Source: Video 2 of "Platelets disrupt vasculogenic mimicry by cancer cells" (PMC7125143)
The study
The authors ask whether human platelets affect vasculogenic mimicry (VM), meaning vessel-like structures made by cancer cells themselves rather than by endothelial cells. They use melanoma and breast cancer lines in culture, and mouse tumour models.

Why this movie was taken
It is one of three live-imaging movies of human C32 melanoma cells in the VM assay, in which cells are seeded on a layer of basement-membrane matrix, without or with unstimulated platelets from healthy donors. The set covers no platelets and increasing cancer cell:platelet ratios (1:5 and 1:20 in the supplement; the methods also list 1:2). The file's caption does not give its condition; by order it may be 1:5, but this is unsure. Imaged on a CV100 disk confocal microscope over 8 h; 96 frames, so about 5 min apart if evenly spaced. Single greyscale panel that looks like label-free transmitted light; no clock or scale bar in the frames shown.

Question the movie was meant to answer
How do the C32 cells behave and arrange themselves over time in this assay, and does the platelet condition make a difference?

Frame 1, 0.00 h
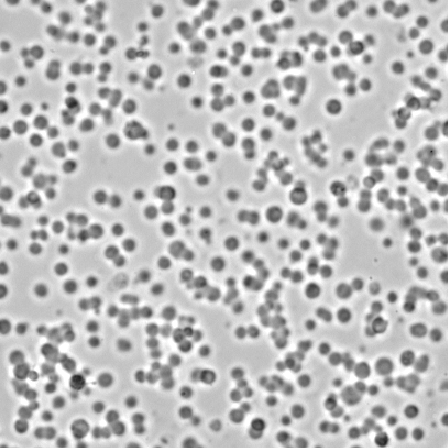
C32 melanoma cells have been seeded on a basement-membrane gel, rich in laminin and collagen IV in the usual preparations. In such assays, cells bind the matrix through integrins, extend actin-driven protrusions and pull with actomyosin. The soft gel transmits that tension to neighbours, so cells align, migrate together and join through cadherin contacts into cords around cell-free spaces. Aggressive melanoma cells can do this without endothelium, which is vasculogenic mimicry. Platelets could alter the process by adhering to the tumour cells or by releasing factors such as TGF-β and PDGF; the experiment asks whether they change network formation, though the condition here is uncertain.

At this point the cells look settled but barely engaged with the matrix: nearly all are round and smooth-edged, with no clear protrusions or spreading. They lie as singles, pairs, short chains and small clumps, separated by irregular bare patches. The chains are beads of still-round cells, so they probably reflect chance settling or incomplete dissociation rather than cords built by traction. A few cells overlap or sit at another focal height, suggesting some rest on others. Platelets, only 2–3 µm across, cannot be identified confidently without a label, so neither their presence nor their absence can be read from this frame.

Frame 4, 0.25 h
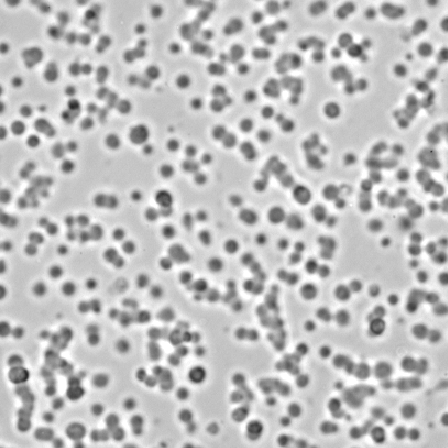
The melanoma cells have begun to stick to one another, and local aggregation is running ahead of any visible spreading on the gel. Over these 15 minutes, neighbours that were touching or almost touching close their gaps: separate cells become doublets, a loose trio becomes one lobed clump, and several small clusters round up. This looks like contacts widening, not cell fusion, although a focus change in the first five minutes also blurs the borders between cells. Cadherin adhesion working with cortical actomyosin could draw cells together this quickly, although settling or rolling on a soft gel could bring some of them into contact.

Isolated cells mostly stay round and keep their places, and the large bare areas persist, so there is no sign yet of long-range traction. Some of the chance-settled chains are tightening into more continuous rows and could seed later cords. Platelet bridging might also help cells stick, but nothing here distinguishes it from direct tumour-cell adhesion.

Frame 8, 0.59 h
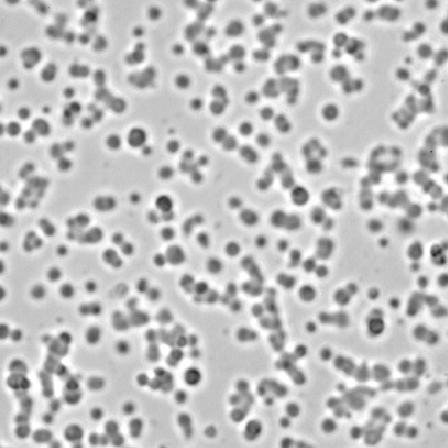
The melanoma cells keep compacting into local aggregates, while a first isolated cell starts to spread on the gel. A two-cell stack rounds into one compact body within about 5 minutes, while a loose group of four or five joins more gradually into a lobed mass. Two large neighbouring cells also close their gap and become a doublet. Rounding of this kind fits cadherin contacts that widen while cortical actomyosin keeps the outer surface tense, although one cell sliding over another could look similar.

Longer chains tighten but keep their length, perhaps because matrix attachment or end-to-end contacts resist rounding. One group has closed into a small ring around a cell-free centre, a loop made from cells already close together, so not evidence of a lumen. Beside a large group that encloses bare gel, a solitary round cell begins to draw out along one axis from about 0.4 h and is about half again as long as wide by 0.59 h. Matrix engagement therefore does not wait for contact with a neighbour; in other work C32 cells on laminin formed focal contacts with integrin α3 and paxillin within 60 min (PMC8254274). Most other well-separated cells stay round and nearly stationary, so attraction remains short-range. A platelet contribution still cannot be judged.

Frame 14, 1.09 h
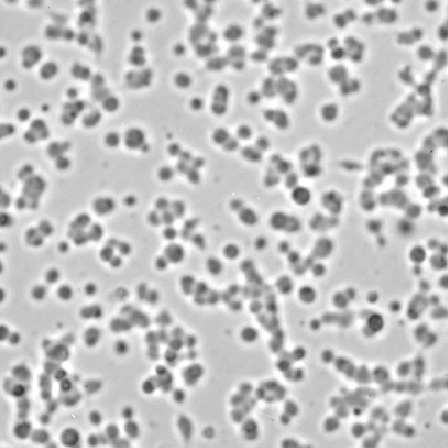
The melanoma cells are now rearranging within their groups as well as joining them, while wider network formation has yet to begin. A round cell perched on a small cluster loses its sharp, dark outline around 0.9 h and settles among its neighbours, leaving a flatter, lobed group. Widening cell and matrix contacts could pull it down, though sinking or focus may contribute. Elsewhere, a pair and a nearby doublet meet over about 15 minutes and settle into an open ring.

Such rings look provisional: one curved group closes, while a larger loop's clear centre partly fills with cells. That supports reading them as packing patterns rather than lumens.

The isolated cell that had begun to elongate becomes a spindle about 2.5 times as long as wide by 0.9 h, and some groups become more angular, as expected from actin-driven spreading on the gel. Most lone cells stay round and stationary, including three neighbours that never close their gaps, so spreading starts one cell at a time and long-range traction remains weak. Whether platelets contribute remains unresolved.

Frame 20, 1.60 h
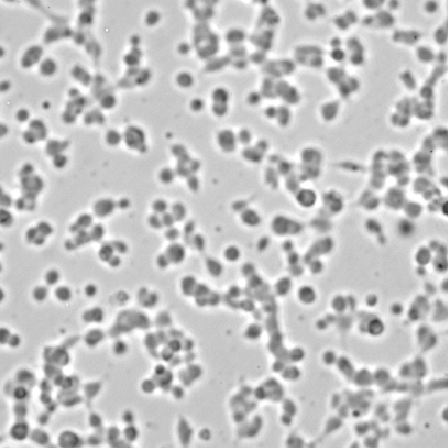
The melanoma cells are moving from simple clumping to engaging the matrix, with several groups now sending out thin, tapered protrusions. A corner cell of the large looped cluster draws out a point toward a neighbouring group, clear by about 1.5 h. Other fine processes reach across bare gel near the upper-left groups and from a tapered cell at the lower edge. Some single cells become pear-shaped or angular. Integrin binding with actin polymerisation probably drives this, and these processes could become the bridges that carry tension between groups, though no bridge has visibly shortened or pulled its ends together.

Compaction continues alongside: a touching pair becomes one body, an arched group smooths into a continuous mass, and small rings fill in, again favouring packing over lumens. Many lone cells, including the separated trio, remain round and in place, so the onset of spreading is uneven. Platelet involvement remains unreadable.

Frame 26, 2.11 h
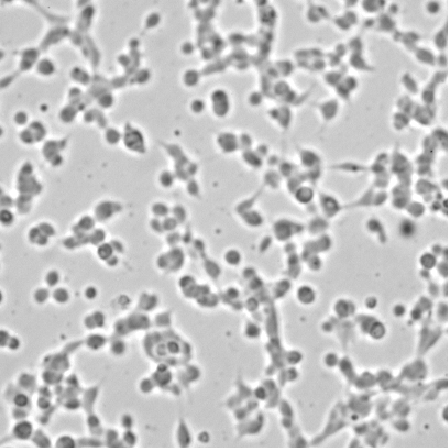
The melanoma cells are now turning their protrusions into links between groups, the first step here from clumping toward a network. The earliest joins come at about 1.7–1.9 h: one cell of a pair extends a process that reaches a nearby cluster, and in the branched group a tapered cell's process meets the flattened patch below it. At about 2.0 h the corner cell of the large looped cluster follows, its process crossing bare gel to a cell of the neighbouring group. That cell, lobed and compact at first, becomes angular and points along the new bridge. Tension through a fresh adhesion could cause this, or the cell may have sent out its own protrusion. The gap has not shortened, so pulling remains unproven.

Just above that bridge, a spindle cell lengthens until it nearly spans the same two groups, and in the branched group a compact doublet stretches and joins the cord.

One knobbly cluster flattens into a smoother-edged, angular sheet with a few rounded cells still distinct inside, as expected if matrix adhesion is overtaking cortical rounding. Some isolated cells, including the separated trio, still stay round. Any platelet effect remains unreadable.

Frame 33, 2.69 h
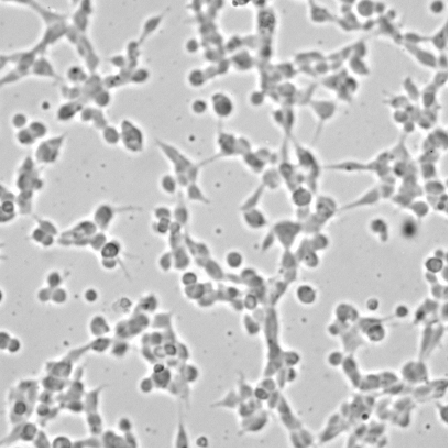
The melanoma cells are now joining neighbouring groups into longer cords, as matrix spreading recruits cells that had stayed round. In the centre, cells draw out into narrow processes that link the upper clusters to those below. To their left, two separate clusters become connected across bare gel. Lower down, a broad cell tapers toward the main cord, probably as tension through its adhesions reshapes it. The earlier bridge to the large looped cluster persists, but its ends come no closer, so these links may resist load more than they shorten.

In the upper left, a round cell flattens into an angular one along the branched cord. Elsewhere, cells extend long processes into empty gel, apparently without a partner yet. The formerly separated trio finally touches, so lack of contact was a delay rather than an inability to move or adhere. The flattened cluster becomes more lobed again, suggesting reversible spreading, although focus may contribute. Platelet effects remain unreadable.

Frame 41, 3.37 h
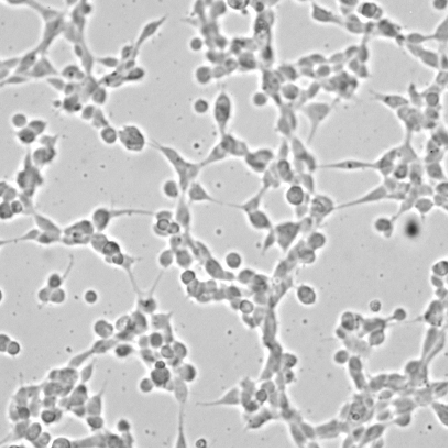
The melanoma cells are now closing loops: protrusions that had been reaching across bare gel find partners, so separate cords become a meshwork. A long process from the left-hand cord extends to the small cluster beside the central cord by about 3.1 h. Below it, a fine process and the arms put out by a cell atop the lower-left clump grow toward each other and meet. In the centre, two facing cells join by a thin link, completing a cell-bordered gap. Their bodies barely move, so gaps are being bridged by actin-driven extension more than by pulling.

Contact also seems to reshape cells: a large round cell becomes a spindle as it joins the cluster beneath it, probably through new adhesions and cortical tension. The earlier trio stays together, but one member sends out a process. Several isolated cells remain round. The enclosed spaces are mesh gaps, not lumens, and any platelet contribution is still unreadable.

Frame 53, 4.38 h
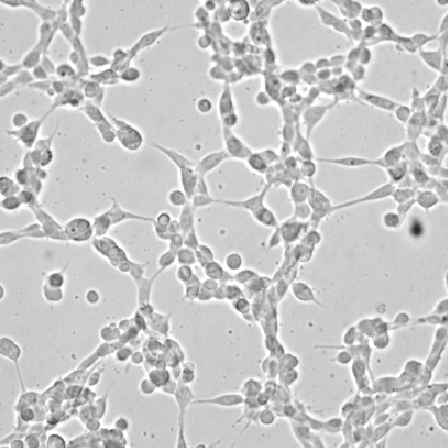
The melanoma cells are now consolidating the meshwork: new bridges still form, while earlier thin links thicken into cell-filled cords. Beside the lower cord, a triangular cell's process reaches the neighbouring stalk by about 3.9 h, and the cell becomes a spindle spanning the gap. The large central spindle joins a second looped cluster, above it, at roughly 4 h. On that cluster's other side a fine process grows out from the cluster and meets the tip of a spindle reaching from the branched group by about 4.2 h, so this gap is crossed from both ends. Above the lower-left clump, fine processes broaden into a Y-shaped junction, probably as cytoplasm or cell bodies move into them along established adhesions.

Recruitment continues. A round cell beside the main cord tapers and sends a process toward open gel, while a pair at the left edge becomes one teardrop-shaped body linked to the clump below; overlap is likelier than fusion. The former trio compacts into two visible bodies. The gap crossed by the long spindle bridges on the right widens slightly, by about a tenth, although changing focus may add to this. The bridges are not drawing the groups together and may be stretched by them. Platelet effects remain unreadable.

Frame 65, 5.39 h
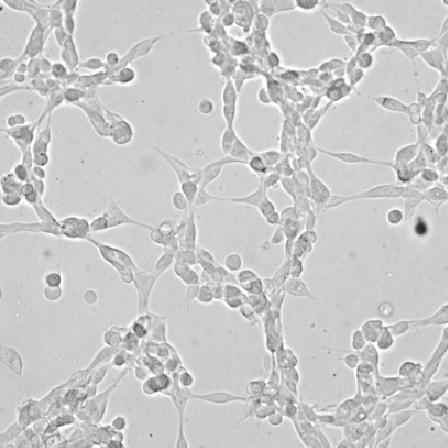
The melanoma cells are now remodelling the meshwork, gaining some links and losing others. On the right, the spindle spanning from the second looped cluster to the right-hand group loses its left-hand contact at about 5.0 h and shortens toward the group it still holds, reopening that gap. Retraction after one end lets go suggests the bridge was under tension, although active withdrawal would look similar. The fine link from the branched group's spindle to the same cluster also parts, by about 4.8 h, leaving a stub on the cluster. The two spindles on the right that stay attached at both ends cross a gap that widens by roughly a fifth, so they are probably being stretched as the groups draw apart. On the left, the elongated cells above the lower clump taper and join the neighbouring large round body, adding a bridge.

The round cell holding the released spindle's other end pinches into two smaller round cells between about 4.9 and 5.2 h, most likely mitosis and cytokinesis. It divides as the spindle lets go, so the two events could be linked, but that is a guess.

Beside the central cord, cells spread into a small enclosed gap, which loses about half its area, and cells in the cord and the bead-like row flatten and pack, though a focus shift may exaggerate this. The tapered cell beside the lower cord draws up against it. Several lone cells remain round. Platelet effects remain unreadable.

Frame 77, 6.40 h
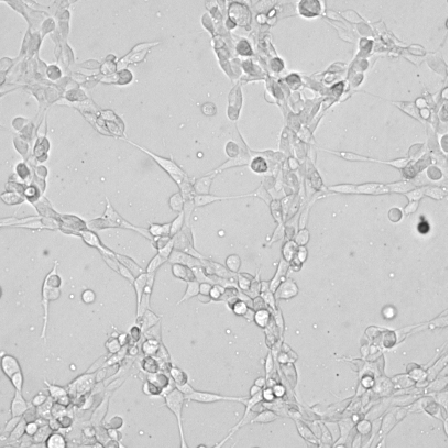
The melanoma cells are still remodelling the meshwork, exchanging links while its overall layout holds. The lobed group at the end of the branched cord tapers toward the central spindle's outstretched tip, and the two meet by about 6.2 h, closing another gap. On the right, the cell that had let go withdraws further until about 6.1 h, then sends a fine process back to the second looped cluster by 6.4 h. That suggests it kept its motility and could rebuild a lost contact through fresh actin-driven extension. Beside the central cord, spreading cells fill nearly all of the small enclosed gap by about 5.9 h, so loops are also lost as the cord thickens.

Elsewhere, the chain below the second looped cluster thins to a thread as one cell rounds up beneath it, and the tapered cell beside the lower cord loses its process and rounds, probably from weakened matrix adhesion. Spreading is still starting late in some cells: one of the isolated left-hand pair draws out a process that is faint at the start of this interval and long by about 5.6 h. Focus drift brightens many round cells and sharpens strands, so those changes need not mean death or flattening. Platelet effects remain unreadable.

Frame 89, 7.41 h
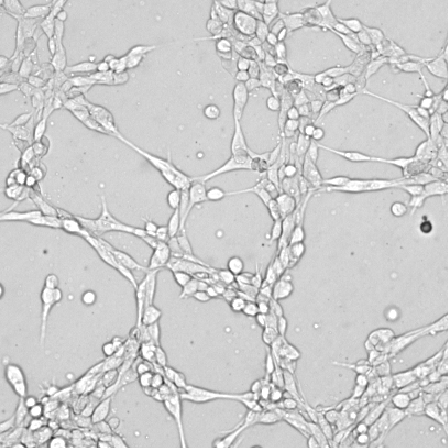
The melanoma cells are strengthening weak links while dividing within the network. The chain below the second looped cluster, thinned to a thread at the last note, becomes a cell-filled cord by about 7.1 h as the round cell beneath it spreads and joins its base. New adhesions and movement of cytoplasm along the thread probably rebuilt it. The regrown process on the right is not visible around 6.6 h, reappears at 6.8 h and thickens into a sturdier bridge. On the other side of the second looped cluster, a fine process grows out toward the branched group's spindle, where the earlier link had parted, and the spindle's own tip lengthens to meet it, but a gap remains.

Three round cells each give way to two smaller ones, most likely by mitosis: one at the end of the bead-like central row by 6.6 h, a dark, granular one below the chain at about 6.9 h, and one beside the upper central cord between 6.9 and 7.1 h. For the dark cell, break-up of a dying cell is an alternative. One daughter in the row then elongates along the cord.

A central bridging spindle also gathers into a rounded body on a thin thread, either rounding for mitosis or losing matrix adhesion. The main junctions hold their positions. Sharper cell edges partly reflect focus, and platelet effects remain unreadable.

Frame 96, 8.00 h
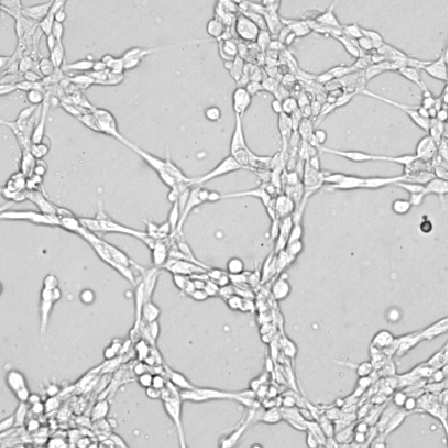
The melanoma cells are keeping the network in place while they withdraw unattached protrusions and divide within it. The triangular cell on the left bridge loses most of its upright process, the isolated pair shortens its long one, and a pointed cell in the bead-like row draws in as the row compacts. Attached bridges mostly persist, so contact probably stabilises adhesions and actin. The fine process from the second looped cluster reaches the branched group's spindle by about 7.8 h, restoring a link that had parted about three hours earlier. The chain below that cluster thins again as its upper cell rounds, so its repair was temporary.

The central bridging cell that had rounded up becomes two small bodies between about 7.8 and 7.9 h while its thread stays attached, most likely mitosis with a retained retraction fibre, so a cell can divide without giving up its bridge. Another round cell in the lower-right group also becomes two.

By 8 h, C32 cells have built a dynamic, cell-bordered meshwork, mainly by aggregation and then bridging. Lumens are not shown, and any platelet effect needs the matched movies.

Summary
C32 melanoma cells on basement-membrane matrix build a multicellular network mainly by sticking to one another first and spreading later. At 0 h they are mostly round and scattered. By 1.1 h neighbours have compacted into clumps, rows and small rings, probably through cadherin contacts and cortical tension, although one isolated cell starts to elongate as early as 0.4–0.6 h. From about 1.5 h many cells send out tapered protrusions, as expected from integrin adhesion and actin polymerisation. The first links between groups form between about 1.7 and 2.0 h, and by 2.7 h groups are joining into cords. Loops close from about 3.1 h, mainly as protrusions and elongated cells cross bare gel. From 3.9 h some thin links thicken as cells or cytoplasm fill them. After about 4.8 h the layout persists while individual links break and regrow, one small loop fills in, and round cells appear to divide within the network. By 8 h continuous cords border large cell-free spaces. The molecular steps are inferred, since nothing is labelled.

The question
The movie shows clearly how the cells arrange themselves: scattered round cells (0 h) become local aggregates (1.09 h), then linked groups with protrusions (2.69 h), a meshwork (5.39 h) and a persistent but remodelling network (8 h). This is the planar network scored as vasculogenic mimicry in such assays, but lumens, flow and a deposited matrix lining are not shown.

Whether platelets make a difference needs the other two movies, and these behave very differently. In Video 1 the cells form rounded clumps and almost no cords in 8 h; in Video 3 they form partial cords with many separate clumps. At 8 h the largest connected mass holds about 98% of the cell-covered area here, 35% in Video 3 and 14% in Video 1. Small platelet-sized specks on the bare gel follow the opposite order: most in Video 1, fewer in Video 3 and fewest here around 3 h. If the specks are platelets, this movie would have few or none, and more platelets would go with less network; the file order would then not follow the dose. If the file order is right, Video 1 has no platelets and platelets would help instead. C32 cells without added platelets form networks within 6 h in a similar assay (PMC8254274), which favours the first reading. It stays unproven: no condition is stated, the specks are unlabelled and could be debris, and each movie is one field. Labelled platelets and replicate fields scored for bridging time and loop number would settle it.

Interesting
First, early settling may bias the final layout without fixing it. Areas inside wide gaps at 1.09 h are still bare at 8 h in about 65–71% of cases, against 51% by chance; for gaps at 4.38 h it is about 83–86%. The central cord at 8 h also follows a chain already present at 1.09 h. Confidence is moderate, from one field. Seeding cells in defined patterns, or tracking nuclei from 0 h, would test it.

Second, contact may stabilise protrusions. Attached bridges mostly outlast free processes, and some isolated cells stay round to 8 h. Contact is not required for spreading, because one of the first cells to elongate was isolated. Confidence is low to moderate, since round cells may be unhealthy. Mosaic cadherin knockdown, sparse seeding and viability dyes would separate these explanations.

Third, bridges seem to be stretched rather than to shorten. The gap crossed by two long bridges is about 50 units wide at 2.1–2.7 h and over 70 at 5.4 h, so the bridging cells lengthen as the groups draw apart. One bridge withdrew after losing an end near 5 h, then regrew from 6.3 h. Confidence in the lengthening is fairly high, but in tension only moderate, since active extension and retraction would look similar. Laser cutting, traction microscopy and myosin inhibition could decide.

